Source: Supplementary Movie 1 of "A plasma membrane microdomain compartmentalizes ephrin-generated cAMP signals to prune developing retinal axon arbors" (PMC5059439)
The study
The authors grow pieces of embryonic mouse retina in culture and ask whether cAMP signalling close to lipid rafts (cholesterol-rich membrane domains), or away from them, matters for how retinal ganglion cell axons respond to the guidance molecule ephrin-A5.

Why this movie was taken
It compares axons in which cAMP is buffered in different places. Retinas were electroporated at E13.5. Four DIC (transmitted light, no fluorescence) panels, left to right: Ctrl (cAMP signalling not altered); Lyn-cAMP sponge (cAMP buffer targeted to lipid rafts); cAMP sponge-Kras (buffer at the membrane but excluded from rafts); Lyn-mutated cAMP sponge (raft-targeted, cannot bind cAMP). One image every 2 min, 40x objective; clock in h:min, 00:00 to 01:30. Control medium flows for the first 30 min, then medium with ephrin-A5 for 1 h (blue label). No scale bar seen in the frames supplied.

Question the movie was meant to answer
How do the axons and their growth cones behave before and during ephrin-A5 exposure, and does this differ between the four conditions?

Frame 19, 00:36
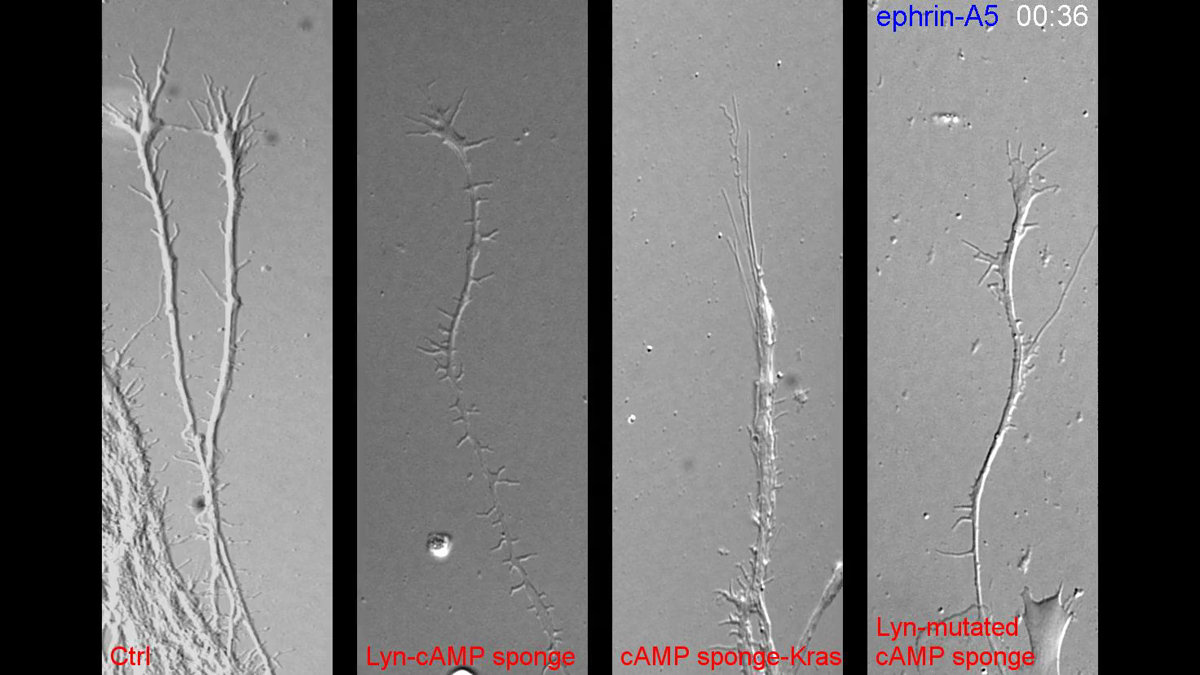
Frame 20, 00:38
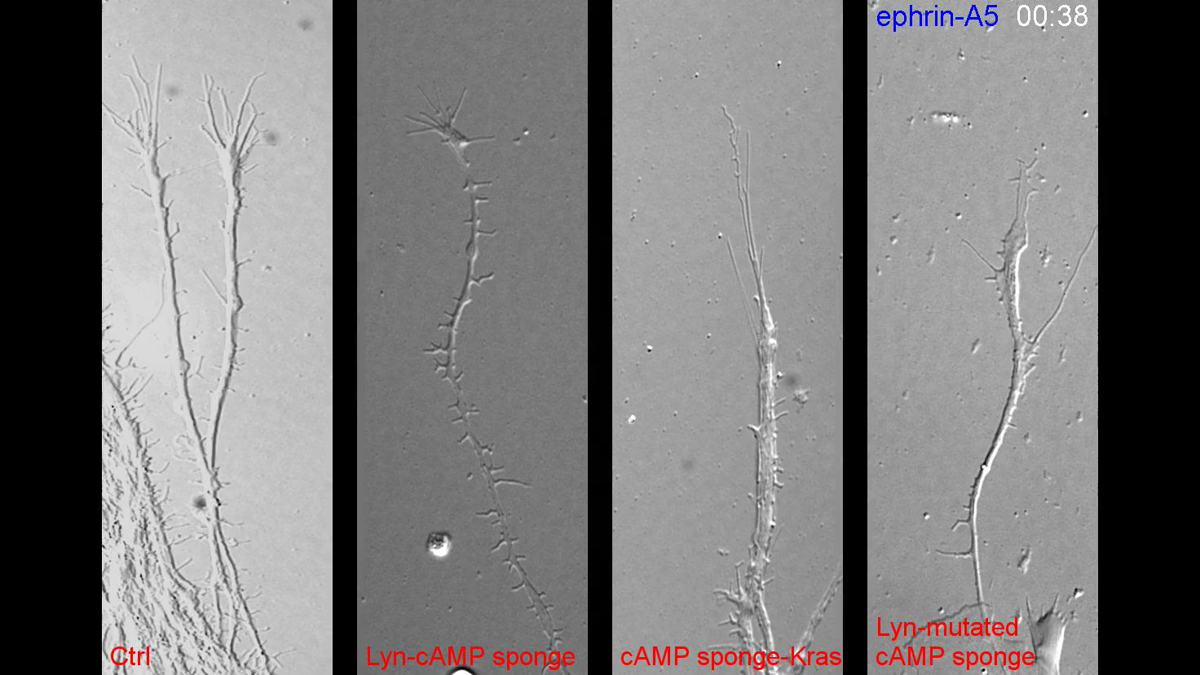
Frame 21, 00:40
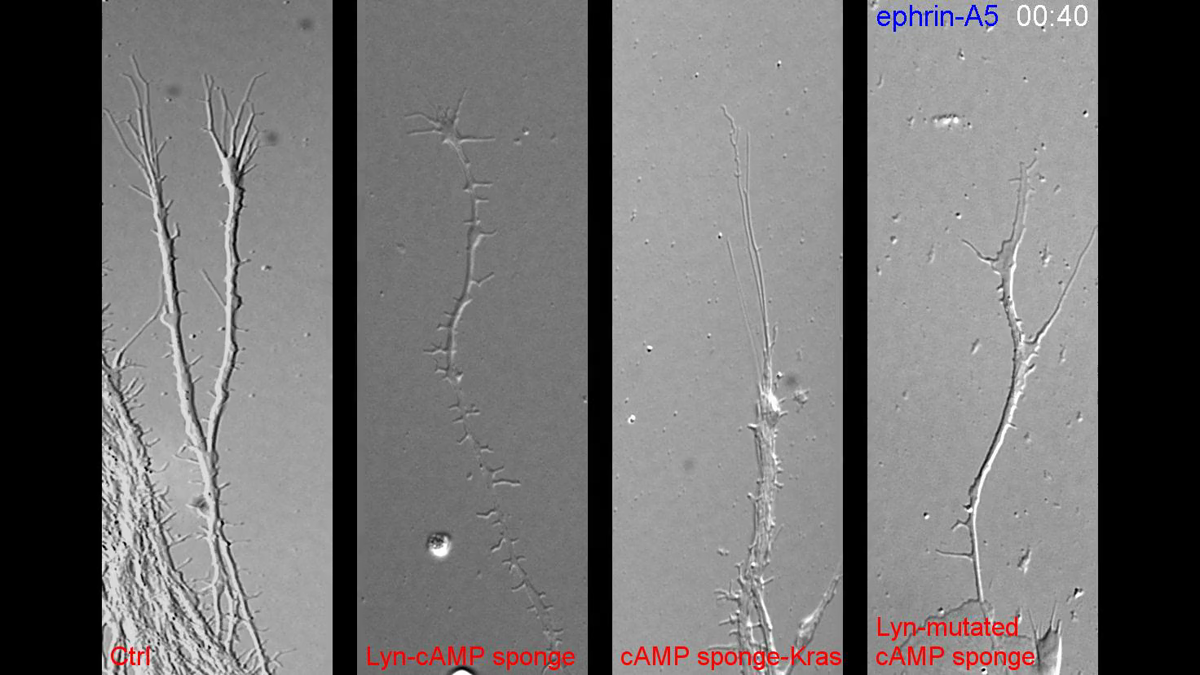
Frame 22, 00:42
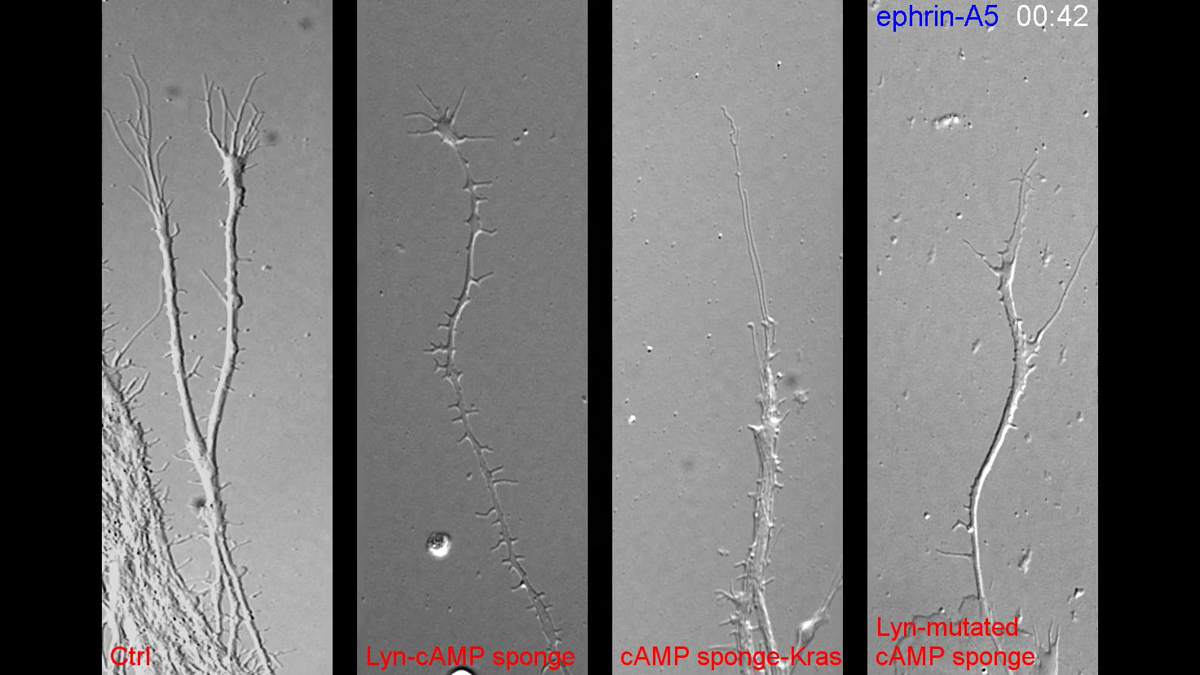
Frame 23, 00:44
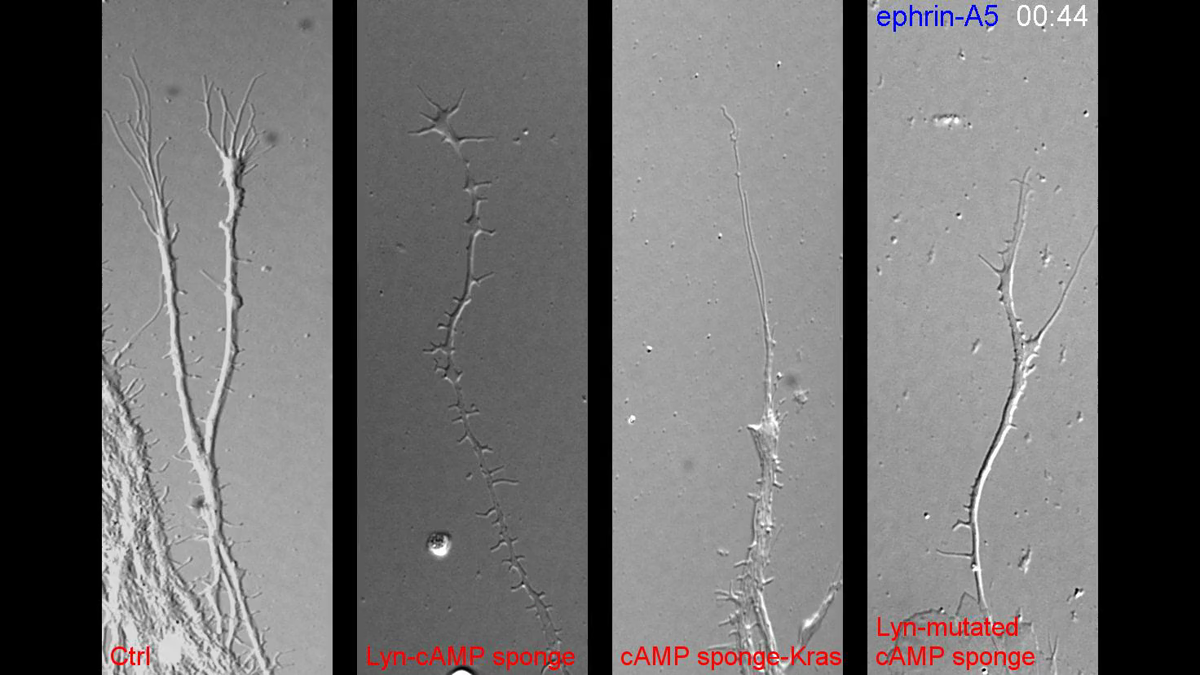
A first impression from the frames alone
Growth arrest and growth cone shrinkage separate from axon withdrawal. Seen: the Lyn-sponge tip loses its fan by 00:36 and stops advancing. It ends as a slender tip at 01:30, yet the tip and shaft stay almost in place for an hour. Control, Kras and mutated-sponge axons also lose their veils but then withdraw far. Known: ephrin-A5 normally causes both collapse and retraction. Inference: veil loss and growth arrest may need less raft cAMP signalling than the contractile or adhesion-release step that pulls the shaft back. This is a graded split, not simple insensitivity. Only one axon is shown.

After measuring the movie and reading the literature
Growth cone collapses but the axon stays put
With cAMP soaked up near lipid rafts, the one retinal axon filmed lost its growth cone fan and stopped growing when ephrin-A5 arrived but did not pull back over the next hour, a split the source paper itself states and plots for 19 such axons.

What cannot be tested comes first. The movie holds one Lyn-cAMP sponge axon, one ephrin-A5 exposure and no reporter of contraction or adhesion, so the first reader's mechanism (a lower signalling requirement for collapse, and a separate contractile or adhesion-release step) is untested.

What is seen is clear. Before ephrin-A5 the Lyn-sponge axon grows behind a broad fan. Within about 4-6 minutes of the switch the fan is reduced to a few filopodia on a narrow core. Tip area falls from about 3970 to 2460 px between frames 18 and 20 and to about 1030 px by frame 46. Growth stops. Five of five followed axons lose their fans; the shafts of all four non-Lyn axons withdraw, and that of the single Lyn axon does not.

To compare panels fairly, each axon's shaft contrast was normalised to its own value around the switch. At 01:30 four bands of the Lyn shaft keep 0.84-1.39 of it, while control bands keep 0.24-0.35, Kras 0.08-0.16 and the mutated sponge 0.19 or less. Drift is at most 3 px, and refocusing does not explain the change. Two cautions: withdrawing axons also leave fine filaments near the old tip, so only the shaft is diagnostic; and the late thinning of the Lyn neck is visible but shows no steady loss of contrast, so slow withdrawal is not shown in this axon.

The best explanation is the authors' own: cAMP signalling beside lipid rafts is needed for the retraction phase, not for the initial collapse. They say Lyn-cAMP sponge 'did not affect growth cone collapse, but subsequent axon retraction was slowed', citing this movie. Figure 5 shows this same axon and plots 19 Lyn-sponge axons against 76, 22 and 15 others. Disrupting rafts with sphingomyelinase or cholesterol oxidase gives the same split. For mechanism they propose that the sponge keeps cAMP at a floor, so the fall that drives retraction cannot happen; this does not require a graded dose difference. A 2023 paper likewise treats collapse with and without retraction as distinct, but finds that raft Ca2+ and cGMP buffers prevent collapse, so the split should not be extended to all raft signalling.

The axon is thin and has many side filopodia from the start, so anchorage may add to its stillness. Supplementary Movie 2 cannot test the point. The finding is right and already stated in the source; only two unquantified shaft swellings are left over. Interest is low.

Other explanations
(1) Insensitivity to ephrin-A5: against, fan loss and growth arrest follow the switch; 0.03. (2) This axon is anchored or thin: for, it is thin with many side filopodia from frame 1; against as the whole account, 19-axon group data; 0.15 as a contributor in this cell. (3) Retraction only delayed or slowed: for, the paper says slowed and the mean falls from about 28 to about 14 um in 60 min, read by eye; against in this axon, shaft contrast kept at 0.84-1.39. Not excluded beyond 1 h. (4) Drift, focus or medium-exchange artefact: drift 3 px or less, focus recovers; 0.02. (5) Non-expressing axon: no axon expressed GFP alone in Supplementary Fig. 5, though GFP is not visible in the movie; 0.03. (6) Spontaneous shrinkage without ephrin-A5: against, the fan is kept for 32-34 min of growth and lost at the switch; no same-length unexposed Lyn axon is shown; 0.03.

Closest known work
PMC5059439 (source, opened): same axon, same conclusion, group data. PMC10300027 (2023, passages opened): same, collapse with and without retraction are treated as distinct behaviours (ephrin-A5 gives both; Slit1 gives collapse with little or no retraction in 20 min; Lyn-bPAC gives both, bPAC-Kras collapse only); different, it uses another repellent and optogenetics, and raft Ca2+ and cGMP buffers prevent collapse. AC1-/- axons (reference 15 of the source) are cited as the same phenotype; not opened. Left as new: nothing in the split itself; only the two shaft swellings in one axon, unquantified and unexplained.

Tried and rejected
Connected-component tip tracking lost the faint Lyn shaft in some frames (y about 500 at frames 19, 21, 23, 45); discarded. A common absolute bulk-front threshold failed in the Lyn panel (thresholds 5 and 6 jump), so my earlier cross-panel pixel comparison is replaced by the self-normalised contrast test. My earlier claim that neck thinning points to slow withdrawal is dropped as undemonstrated. Swelling width by edge mask was insensitive. Four literature searches gave no nearer case than the two papers named.

